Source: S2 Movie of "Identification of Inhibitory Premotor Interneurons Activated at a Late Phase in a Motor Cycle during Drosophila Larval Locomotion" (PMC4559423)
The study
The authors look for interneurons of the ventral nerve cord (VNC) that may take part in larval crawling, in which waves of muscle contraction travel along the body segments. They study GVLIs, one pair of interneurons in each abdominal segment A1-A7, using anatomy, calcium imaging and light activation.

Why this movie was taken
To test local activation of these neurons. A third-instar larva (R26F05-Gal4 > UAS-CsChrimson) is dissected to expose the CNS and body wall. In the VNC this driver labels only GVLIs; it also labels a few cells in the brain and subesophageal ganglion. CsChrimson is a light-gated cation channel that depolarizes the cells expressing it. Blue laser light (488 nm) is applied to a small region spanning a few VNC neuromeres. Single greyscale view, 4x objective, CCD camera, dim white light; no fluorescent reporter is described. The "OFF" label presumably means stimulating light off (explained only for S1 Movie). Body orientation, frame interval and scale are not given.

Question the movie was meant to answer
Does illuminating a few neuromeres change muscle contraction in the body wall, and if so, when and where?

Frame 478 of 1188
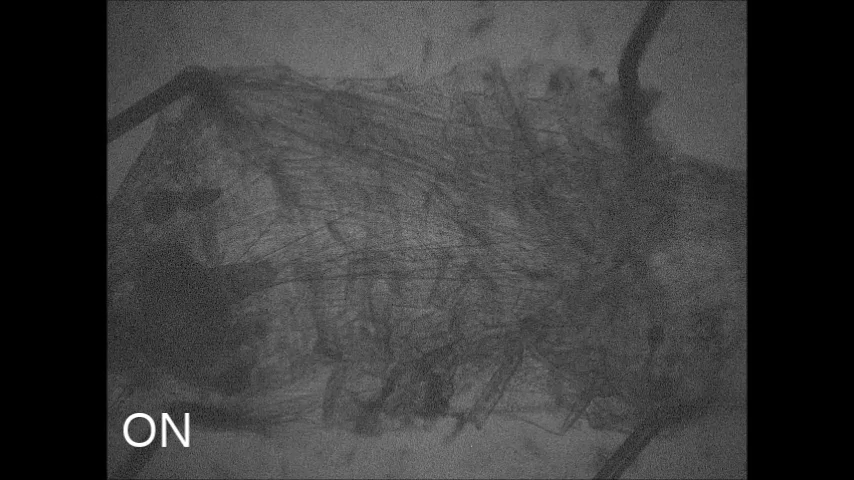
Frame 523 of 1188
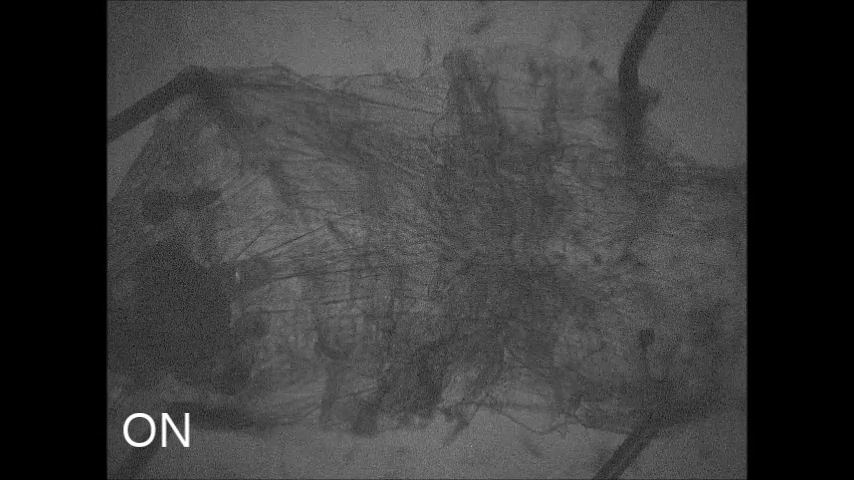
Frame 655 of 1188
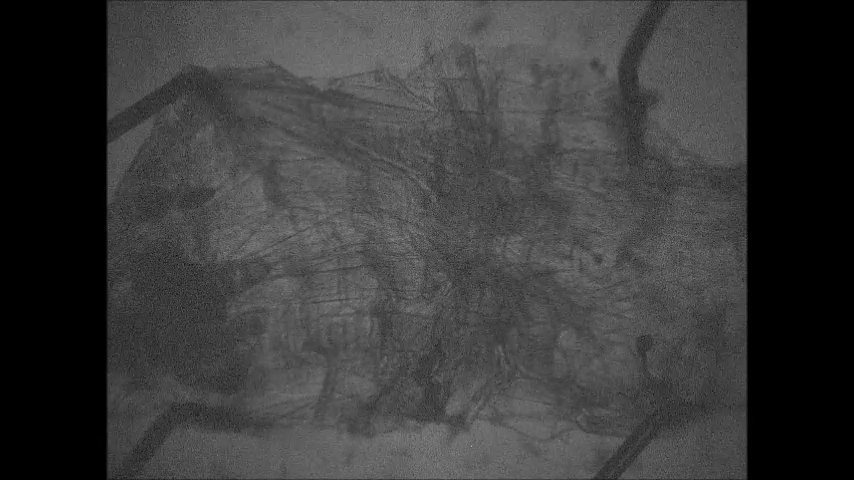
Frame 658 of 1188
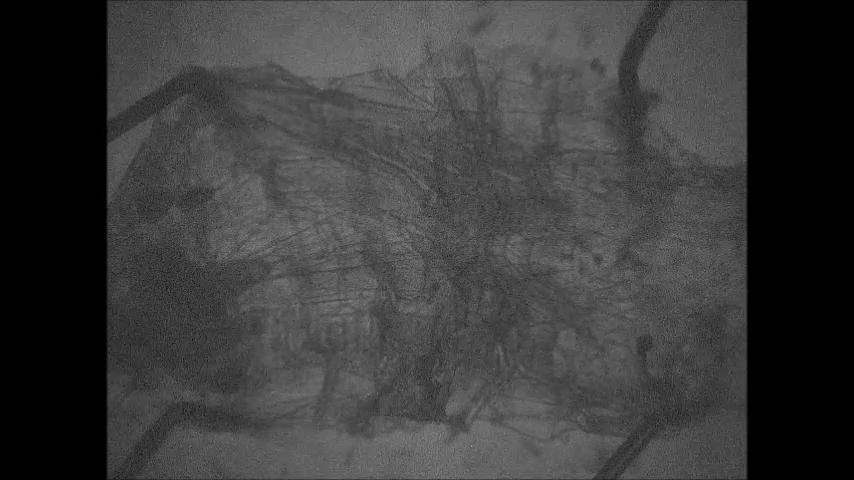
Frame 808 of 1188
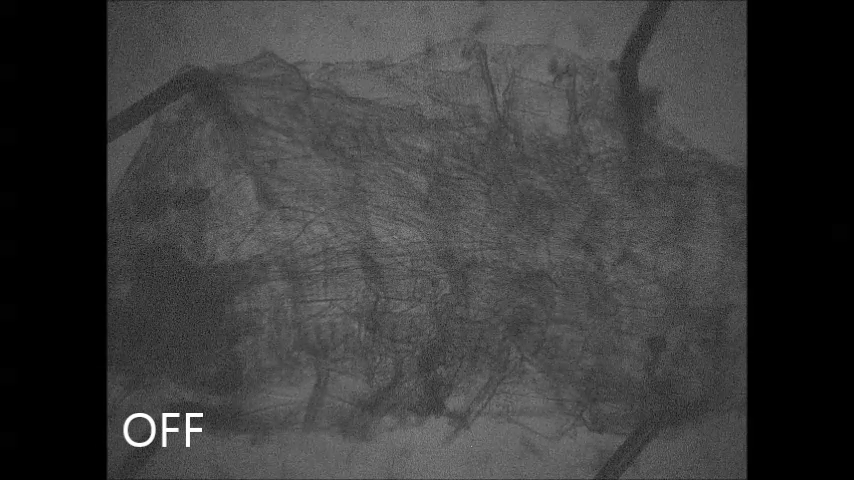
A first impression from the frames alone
The arrested band stays bunched for about 250 frames, as if its segment never received its stop signal. Frames: the band holds its place from about 523 to 775, outlasting the light by more than 100 frames, then opens when the tail pulls on it. In the waves without light the same region re-extends within tens of frames, as the front moves on. Inference: a segment's burst may normally be ended by a signal that depends on recruitment of the next segment, so a block ahead leaves the last segment unreleased. The competing explanation is passive: re-extension may need the pull of neighbouring contraction, and nothing pulled here. Dark oblique folds also persist in the quiet midbody after both completed waves, which supports the passive reading.

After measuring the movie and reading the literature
Stalled crawling wave stays bunched, then slowly reopens
When light on the nerve cord stopped a crawling wave midway along a fly larva, the segments at the halt stayed shortened about three times longer than in unlit waves of the same animal (both filmed larvae), yet they began to reopen while the light was still on and without the wave moving ahead.

What decides between nerve and mechanics here, activity in the stalled segments, was not recorded. That limit comes first.

A crawling wave is a band of contraction passing from tail to head. Light on the nerve cord stopped one at midbody, and the first reader saw the band stay bunched for about 250 frames, as though it never received a stop signal.

The stall and its persistence past light-off are real. The shortening is also long. Measured the same way everywhere, the stalled band is below half-length for 174-188 frames, against 30-82 in that larva's two unlit waves. In the second example the values are 136-188 against 34-80. There is no overlap, in 2 of 2 arrests against 4 of 4 unlit waves, though gauges within an event are not independent.

But the band does not simply hold. It is flat for about 60-100 frames, then opens, beginning before light-off in all five strips of both movies, with no change of rate at light-off in the main movie (20.3 and 21.0 px/100 frames). Patch matching without optical flow shows its anterior edge moving forward and its posterior edge back. How much opens before the tail pulls varies: 37% in one main strip, 68-112% in the others, 70-102% in S3. So the tail pull finishes the job, and in one strip does most of it. The strong claim, a segment left unreleased until pulled, fails in both movies.

Two readings remain. The motor drive may last a few seconds longer and then fade: the flat hold, a yield and re-tightening in S3, and faster recoil at the end of some unlit waves (4 of 7 gauges clearly fast, two slow) favour this. Or the drive may stop on time and the slack wall reopen slowly because nothing ahead pulls: this pinned tissue does keep its shape for 100 frames after a finished wave, and re-opening is fast mainly where neighbours contract. I put these at 55% and 35%.

The stop-signal idea is the source paper's own: GVLIs fire when the front is two or three segments ahead and may end the burst. Its only figure of this experiment ends with the light still on and plots no lengths. The nearest published result, local GDL activation, also halts waves; focal motor-neuron silencing does too, with frequent restart, which is absent here. What remains new is the measured lengthening and spontaneous re-opening, in two larvae, with no locally lit control movie. Its cause is untested.

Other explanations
1. Purely passive hold (about 35%): drive ends at about the usual time and the wall stays bunched because nothing ahead pulls it. For: after a completed wave the fillet keeps its shape, two gauges changing by about 1-2 px over roughly 100 frames, until the tail pulls; in one main strip most opening waits for the tail pull; re-opening in unlit waves is much faster where neighbours contract. Against: flat, then delayed opening on both sides, with no change at light-off, is not the prompt decay expected from the moment of arrest; some end-of-wave recoil is fast. Published viscoelasticity (c ~240 mN s/mm, springs of a few mN/mm) gives slow terms of tens of seconds but, in that model, also prompt recoil after a brief contraction (inference), so it does not decide.
2. Opening driven from outside the band, by anterior tissue pulling or by CsChrimson adaptation releasing anterior segments (about 8%). For: anterior landmarks drift forward in both movies, more than posterior ones move back in some rows; head tissue moves at ~690-740 in S3; the authors invoke CsChrimson adaptation for S1. Against: posterior landmarks also move back, and opening begins before the S3 head movement.
3. Display, drift or focus artefact (<3%): pins stay put, mean brightness varies under 2%, two tracking methods agree, and a second larva repeats it.

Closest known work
NEAREST: PMC4829418 (Fushiki 2016, opened). Local activation of inhibitory GDLs in two or three segments at the wave front, in the same kind of preparation and set-up, halted waves in 18/25 trials, with restart in 4/25, and relaxed muscles in the lit segments; Fig 7F2 plots a halted wave (not viewed). Same: local block, stalled front. Differs: no duration or release of the last contracted segment is given in the text read. It also saw no GVLI (A08a) synapses on motor neurons, against the direct stop-signal model.
PMC3247229 (Inada 2011, opened): focal halorhodopsin block of motor neurons ahead of the front halts the wave, usually restarting there at light-off; here neither arrest restarts and the next wave begins at the tail. Fig 7D was not viewed and may show the duration of the last segment.
PMC8134441 (opened): inhibiting Canon neurons, which feed GVLIs, prolongs contraction, but only in backward waves.
PMC4959844 (opened): 'mission accomplished' feedback from the same segment ends its burst.
PMC9199175 (opened): larval viscoelasticity.
LEFT AS NEW: the measured ~3-fold lengthening and spontaneous re-opening of the segments behind a block, in two larvae.

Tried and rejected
Following landmarks from the quiet body (frame 231) through the first tail pull: failed its own correlation check (0.21 tracked, 0.35 untracked), so no resting-length baseline is claimed. Recovery relative to the pre-arrest span ranges 0.40-2.57 across main strips because that baseline was moving; replaced by half-times and by post-pull fractions. An earlier summary that about 70% of opening precedes the tail pull was a mean; the strip range is 0.37-1.12. Band darkness as a measure of contraction: rejected, since folds stay dark in quiet tissue. A check's last S3 rows were cut off; a check reran them in full.

